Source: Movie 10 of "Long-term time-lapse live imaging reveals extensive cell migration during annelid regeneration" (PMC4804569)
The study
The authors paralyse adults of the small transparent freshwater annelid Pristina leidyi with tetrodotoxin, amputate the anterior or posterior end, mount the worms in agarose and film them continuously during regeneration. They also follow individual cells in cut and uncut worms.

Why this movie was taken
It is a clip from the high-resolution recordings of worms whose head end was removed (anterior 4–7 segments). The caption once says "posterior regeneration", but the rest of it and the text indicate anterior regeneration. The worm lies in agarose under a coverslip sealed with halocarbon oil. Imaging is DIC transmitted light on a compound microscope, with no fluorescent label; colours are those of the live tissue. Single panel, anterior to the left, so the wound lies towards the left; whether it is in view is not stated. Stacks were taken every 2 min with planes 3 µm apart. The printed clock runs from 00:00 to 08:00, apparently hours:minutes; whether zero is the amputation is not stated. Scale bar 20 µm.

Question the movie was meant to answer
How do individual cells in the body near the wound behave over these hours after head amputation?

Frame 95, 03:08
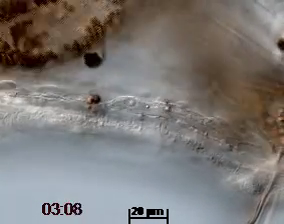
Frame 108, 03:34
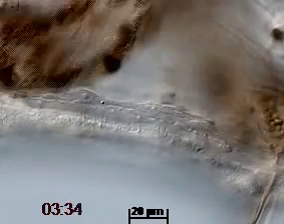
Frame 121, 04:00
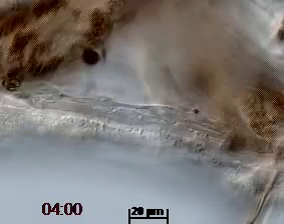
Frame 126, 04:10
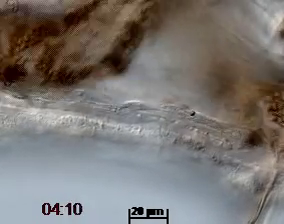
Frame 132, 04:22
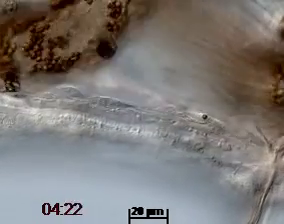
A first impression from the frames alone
Single-file, one-way traffic of pale cells over one strip of wall at similar speeds. Seen: successive lens-shaped cells with a round inner profile travel along the same surface, all toward the wound, at roughly 0.7-1.3 µm/min by the notes, while wall texture stays fixed and the gut moves both ways. Inference: a persistent polarity cue or an aligned substrate (muscle fibres, matrix) guides them, or each follows a trail left by the one ahead. The background predicts moving cells but does not explain a repeated one-way lane. Their start near 02:58 is not a reliable onset, because the focal plane had changed shortly before.

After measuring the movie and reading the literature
Pale cells glide one by one toward wound
After a worm loses its head, six of six pale spindle-shaped cells that could be traced in one optical plane glide one after another toward the wound at about 1 µm per minute, which is the migration the authors made this movie to show.

Two tests the lane claim needs could not be run: other z-planes, to see whether traffic is confined, and any perturbation of cells or substrate. So the lane and its guidance are untested.

The observation itself is real. When the coelomic face of the body wall is straightened and plotted against time, pale cells appear as successive oblique streaks leaning toward the wound, while the outer wall stays still. Six of six traced cells, between frames 84 and 217, went wound-ward over 48-96 µm at mean speeds of 0.83-1.06 µm/min and kept their order (hand-seeded tracks). A search without seeds found about eight times more wound-ward than opposite signal in the upper surface band and nothing in the wall at the same threshold. Against strict one-way traffic, the strongest single segment runs away from the wound, and at the strictest threshold in the lower surface band away exceeds wound-ward (168 vs 124). That strongest signal is a dark granule-bearing body creeping backward on the same surface. One-way therefore describes the pale cells only.

The cells are very probably the authors' 'sliders', putative neoblasts: shape, position, speed and the division of the last cell match. The paper reports that after head removal sliders move mainly anteriorly, 34 of 35 over the lateral peritoneal lining, and cites this movie. It also made the proposed direction test: the bias reverses after posterior amputation. Uncut worms keep a weaker anterior bias, with displacements a third as large (11.2 vs 36.7 µm).

The single-file look needs no special cue. One plane cuts a two-dimensional wall edge-on, so any traffic there would look single-file (inference). About 25 of 35 sliders in Fig 7b go anteriorly and 10 do not; six of six then has a chance of about 0.13 if cells are independent. Cells pass a fixed point at irregular 26-67 min intervals, which argues against contact following but does not exclude a trail. Movie 5 shows several sliders along nearly one line at about 6-8 h, with one later posterior segment; it may be the same animal.

Four of six cells slow toward the wound-side end of the view; two do not clearly do so. This may be geometry. Frame 84 is not an onset, since a different plane and gut pigment hide the surface earlier.

Verdict: wound-directed movement confirmed and already published; lane or trail guidance untested. The other annelid papers opened rely on stained or indirectly labelled tissue. Low interest.

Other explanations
1. A real guided lane (aligned muscle or matrix). For: fibre-like lines lie under the cells; Movie 5 puts several sliders and an earlier eleocyte on nearly one path. Against: one plane cannot show confinement; 34/35 sliders on lateral peritoneum shows a broad route, not a strip. About 25% as an added contributor, compatible with the main account; untested.
2. Trail following or contact with the cell ahead. For: order kept in 6 of 6. Against: intervals 26-67 min, gaps mostly 17-67 µm, varying speeds. None of this excludes a deposited trail. About 5%; untested.
3. Passive drift, gut push or focus change. Against: wall static while cells move; gut moves both ways; tracks last 56-110 min; wall control 0 at threshold 0.30. Under 2%.
4. Anterior drift unrelated to injury. For: uncut sliders have a significant anterior bias (p=0.03, n=25). Against: mean displacement 11.2 vs 36.7 µm in anterior amputees; bias reverses after posterior cuts. About 5%.

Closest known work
PMC4804569 (opened, source) is the nearest: same cells, direction, route, speed and this very movie. Left as new: only the order and spacing of 6 cells in one plane, and a tentative slowing in 4 of 6.
PMC3353931 (opened, passages): Enchytraeus japonensis, stained specimens; neoblasts divide and daughters migrate together to the amputation site; no live tracking or lane in the passages read.
PMC5911572 (opened, passages): Capitella teleta, indirect EdU tracking of migration during posterior regeneration; cites Zattara 2016 as the live-imaging case.
Not opened, abstract only: PMC3367809, PMC9129880 on follow-the-leader chain migration in neural crest.

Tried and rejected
Fourier direction ratio: right sign overall, weak contrast, two surface bins reversed. First unseeded search was swamped by static structure, finding only two moving segments (0.79 and 0.53 µm/min, both wound-ward); repeated with static signal removed and slow slopes excluded, where short segments gave some slower speeds (0.33-1.12) than the seeded means. Drift: horizontal shift within ~3 px in the frames printed after frame 80. Same-worm match of Movie 5: not established, crossing intervals do not clearly match. Regular pacing rejected: 26-67 min.

